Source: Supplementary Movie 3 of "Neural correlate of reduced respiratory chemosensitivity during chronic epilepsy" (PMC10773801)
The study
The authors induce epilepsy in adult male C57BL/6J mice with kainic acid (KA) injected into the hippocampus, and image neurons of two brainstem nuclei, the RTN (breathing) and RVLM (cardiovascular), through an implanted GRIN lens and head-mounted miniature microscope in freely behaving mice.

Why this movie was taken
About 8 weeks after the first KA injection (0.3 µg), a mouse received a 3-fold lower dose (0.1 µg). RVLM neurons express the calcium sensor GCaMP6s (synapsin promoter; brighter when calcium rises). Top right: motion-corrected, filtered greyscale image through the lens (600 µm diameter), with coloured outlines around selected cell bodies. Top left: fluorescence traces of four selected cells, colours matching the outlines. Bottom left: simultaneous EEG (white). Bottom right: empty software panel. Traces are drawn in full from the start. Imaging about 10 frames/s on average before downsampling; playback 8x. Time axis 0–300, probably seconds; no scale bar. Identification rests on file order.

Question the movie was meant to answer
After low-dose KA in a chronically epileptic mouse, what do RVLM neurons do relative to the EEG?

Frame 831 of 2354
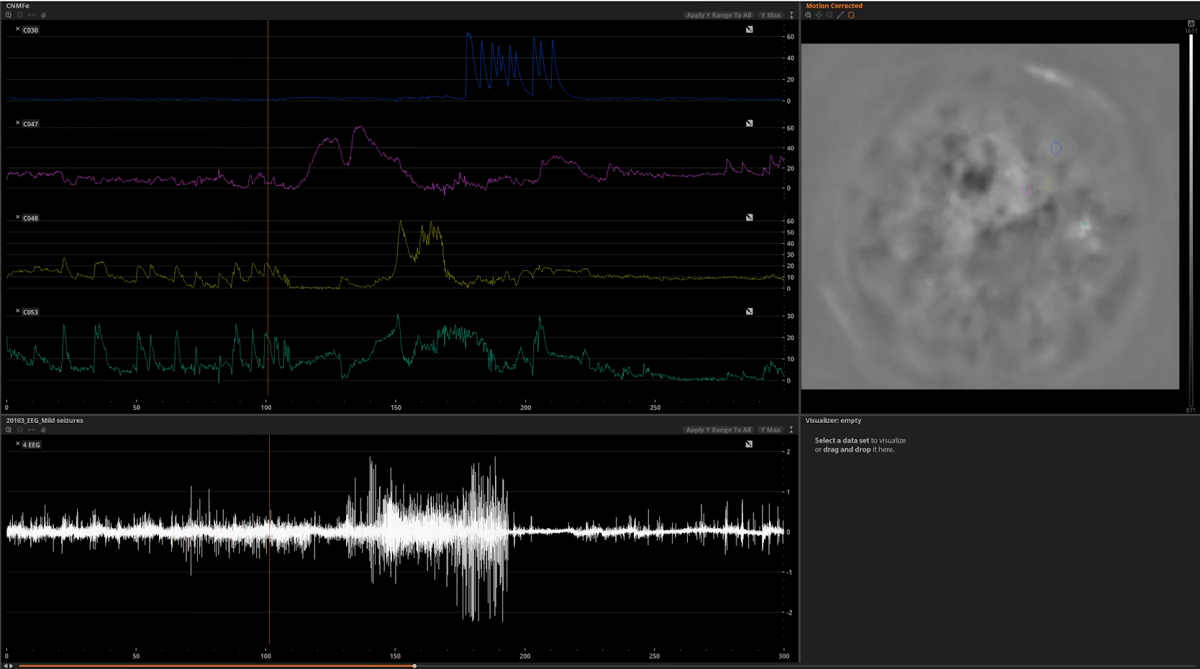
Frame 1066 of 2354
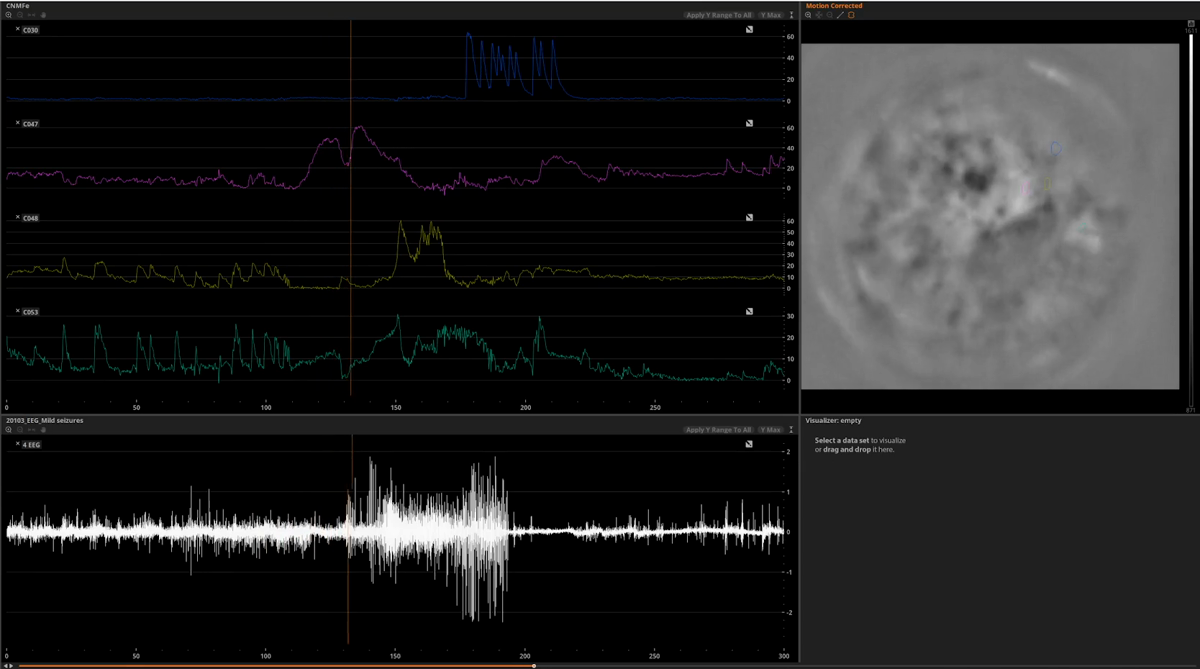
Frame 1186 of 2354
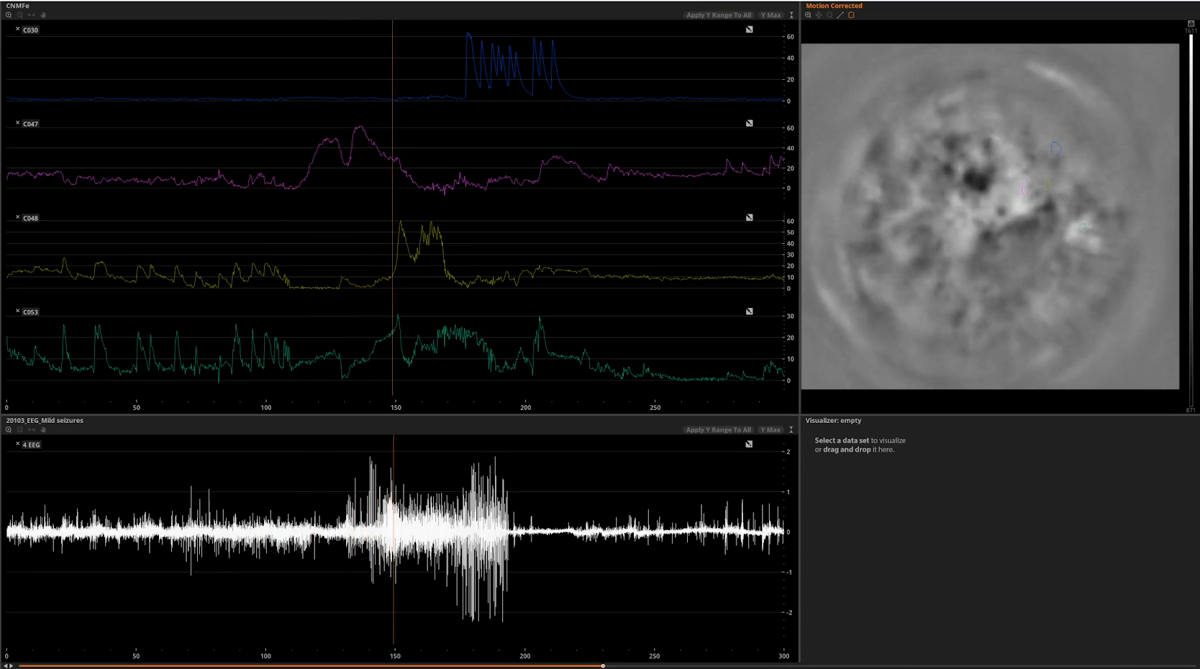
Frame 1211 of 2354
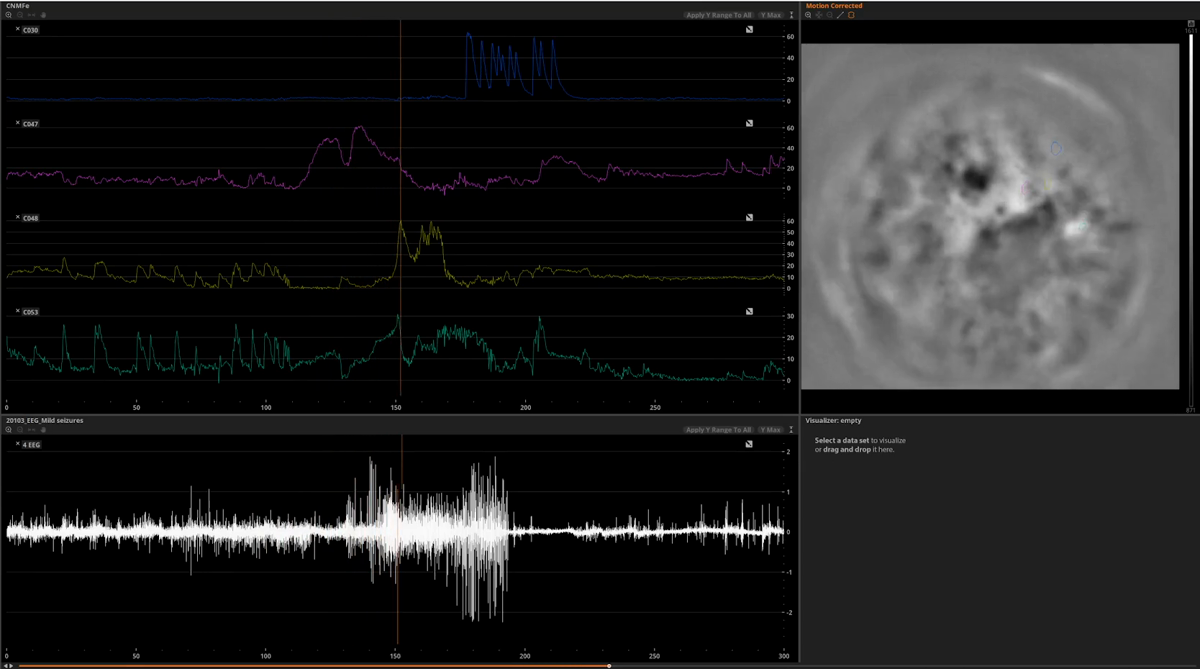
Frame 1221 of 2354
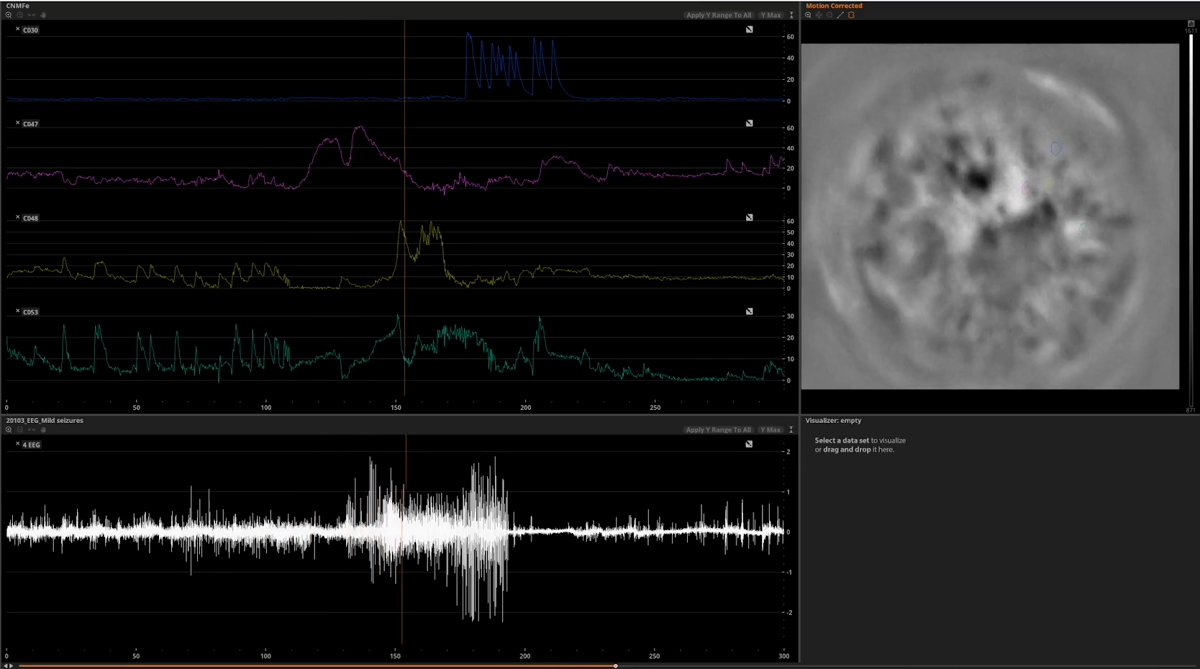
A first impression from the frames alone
An RVLM cell or local patch activates about 18 s before the EEG seizure, while the tissue is still. Seen: C047 climbs from about 112 s over some ten seconds to a plateau. The tissue patch at its outline brightens in place (compare frames 929 and 995), while large EEG deflections begin only near 130-131 s. C030 and C048 do not join. Inference: a medullary autonomic site is engaged before this EEG electrode shows a seizure. This could come from a deep hippocampal focus the EEG misses, a pre-ictal autonomic change, or the animal coming to rest. The stillness makes displacement an unlikely cause of the rise. It is one event, and nearby neuropil may contribute.

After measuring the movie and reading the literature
Brainstem spot brightens before the visible EEG seizure
In one seizure of one epileptic mouse given kainic acid, one of four displayed cells in the blood-pressure region of the brainstem brightened 13-17 seconds before large seizure waves appeared on the EEG, but the EEG had already changed by mid-rise and no clear lead was found at the other seizures shown in the paper's movies.

The tests that would settle this finding cannot be run here: there is no depth electrode, behaviour video, ECG, reference colour or second low-dose RVLM seizure. Where a repeat could be sought, it came out negative: no clear lead at 12 nominal EEG onsets in three other movies, two of them ambiguous and three poorly aligned.

The RVLM drives sympathetic output, so its timing relative to a seizure matters for sudden death in epilepsy. The first reader noted that C047 activates about 18 s before the EEG seizure.

The rise itself is real. The trace reaches 10% of plateau at 114.1 s and 90% at 121.0 s; large EEG deflections are sustained from 131.0 s. In the image the spot goes from 143 to 172 grey levels, over twice any baseline change at the same lag. Its half-maximum width, 20.5 px, matches the spiking cell C030, although a skirt also brightens. It is 1 of 4 displayed cells and, by eye, 1 of 10 in Figure 2D.

"Still" is only partly true. Around C047 no shift was measured, but the lower field steps by about 1.5 px at 110 s and stays there through the rise. A similar jump at 70-85 s had no such effect, and a step does not explain a smooth climb, yet axial shift and neuropil remain possible.

The reading as a lead over the seizure is weaker still. The EEG is not quiescent: its core thickens from about 80 s, then collapses at 117.5 s, as C047 passes half-rise. Movement-like transients in two other cells stop at about 109 s. So C047 rises within a change of state that the EEG shares: early ictal arrest, or a quiet bout after anaesthesia. C047 has another, smaller hump in flat EEG after the seizure, and its lead index reaches +0.34 outside the event against +0.41 at onset. Quiet windows lack the rise but are not behaviour-matched. Kainate was already present, and after systemic kainate CA1 calcium can build up before convulsions with little EEG sign. I favour early recruitment in a seizure the electrode shows late, at about 50%. That is inference; cause and direction are untested.

The source paper plots this trace in Figure 2D with the hump visible, but its text speaks only of seizures spreading into the RVLM. Supplementary Figure 4, which shows these cells, could not be opened. Pre-ictal sympathetic change is known in patients; vagal signals in kainate-treated rats followed EEG onset. What is left as new is one spot in one event.

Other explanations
1. Behavioural state or emergence from isoflurane (about 25%). For: movement-like transients in C048 and C053 stop at about 109 s; the rise follows; EEG flattens; C047 also rises in flat EEG at 205-225 s; mice came off isoflurane just before recording. Against: windows at 23-33, 40-50 and 230-275 s show no comparable rise (C047 disc about 142-143, range 2.8-7.6), but these were not matched for behaviour. Ictal arrest would merge this with the best explanation.
2. Focus or posture shift, out-of-focus light (about 15%). For: lower-field step of about 1.5 px and gain dip at 110 s, held through the rise; single wavelength; slow shape lacking the fast rise and exponential decay the authors require. Against: smooth rise after the step, spot-shaped, no local shift, little gain effect; a similar lower-field jump at 70-85 s gave no rise.
3. True pre-ictal autonomic activation before any forebrain discharge (about 7%). For: pre-ictal sympathetic shifts in TLE patients. Against: EEG changes concurrently; no repeat.
4. Coincidental slow activity (about 3%). For: index +0.34 elsewhere in the same trace, and authors chose the trace. Against: size of the pixel change.
Spreading depolarisation is disfavoured: fixed spot at 117-128 s, no front.

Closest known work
PMC10773801 (source, opened): same trace plotted in Fig 2D; timing not discussed in passages read.
PMC4770289 (nearest outside paper, opened in passages): miniscope CA1 GCaMP6f with EEG after systemic KA. Same: slow calcium build-up before convulsions, poorly reflected in EEG. Differs: hippocampus, whole-field wave.
PMC8304923 (opened in passages): TLE patients, sympathetic elevation in the 3 min before scalp-EEG onset. Differs: human, indirect.
PMC11335647 (opened in passages): intrahippocampal KA in anaesthetised rats; vagal change detected 25.3 +/- 13.5 s AFTER EEG onset in 13 of 20 seizures. Opposite order.
PMC6155519, PMC7966782 (search listing only): heart-rate changes before seizures.
Left as new: only that the early signal is imaged at one spot in the RVLM, in one event. My searches found no paper with imaged medullary autonomic neurons leading an EEG seizure, but they covered open-access titles and abstracts only.

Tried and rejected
Displacement: none measured locally, but lower-field step at 110 s and untestable axial motion leave it open. Field-wide brightening: removes about 1 of 32 levels before 128 s. Spreading wave: no front. Tissue patch rather than cell: half-maximum matches C030, but skirt and ring also rise. Movie 2 C29 as a repeat: EEG grows concurrently. First digitisation of other movies used wrong panel coordinates, redone. Movie 2 pixels could not test the fourth burst, as the clip covers only about 800-1000 s. Raw EEG height in the first 30 s and after 262 s was contaminated and not used. Not run: comparison with behaviour-matched rest bouts (no behaviour video in the files) and a comparison of C047 against every EEG flattening (one call was kept for filing).

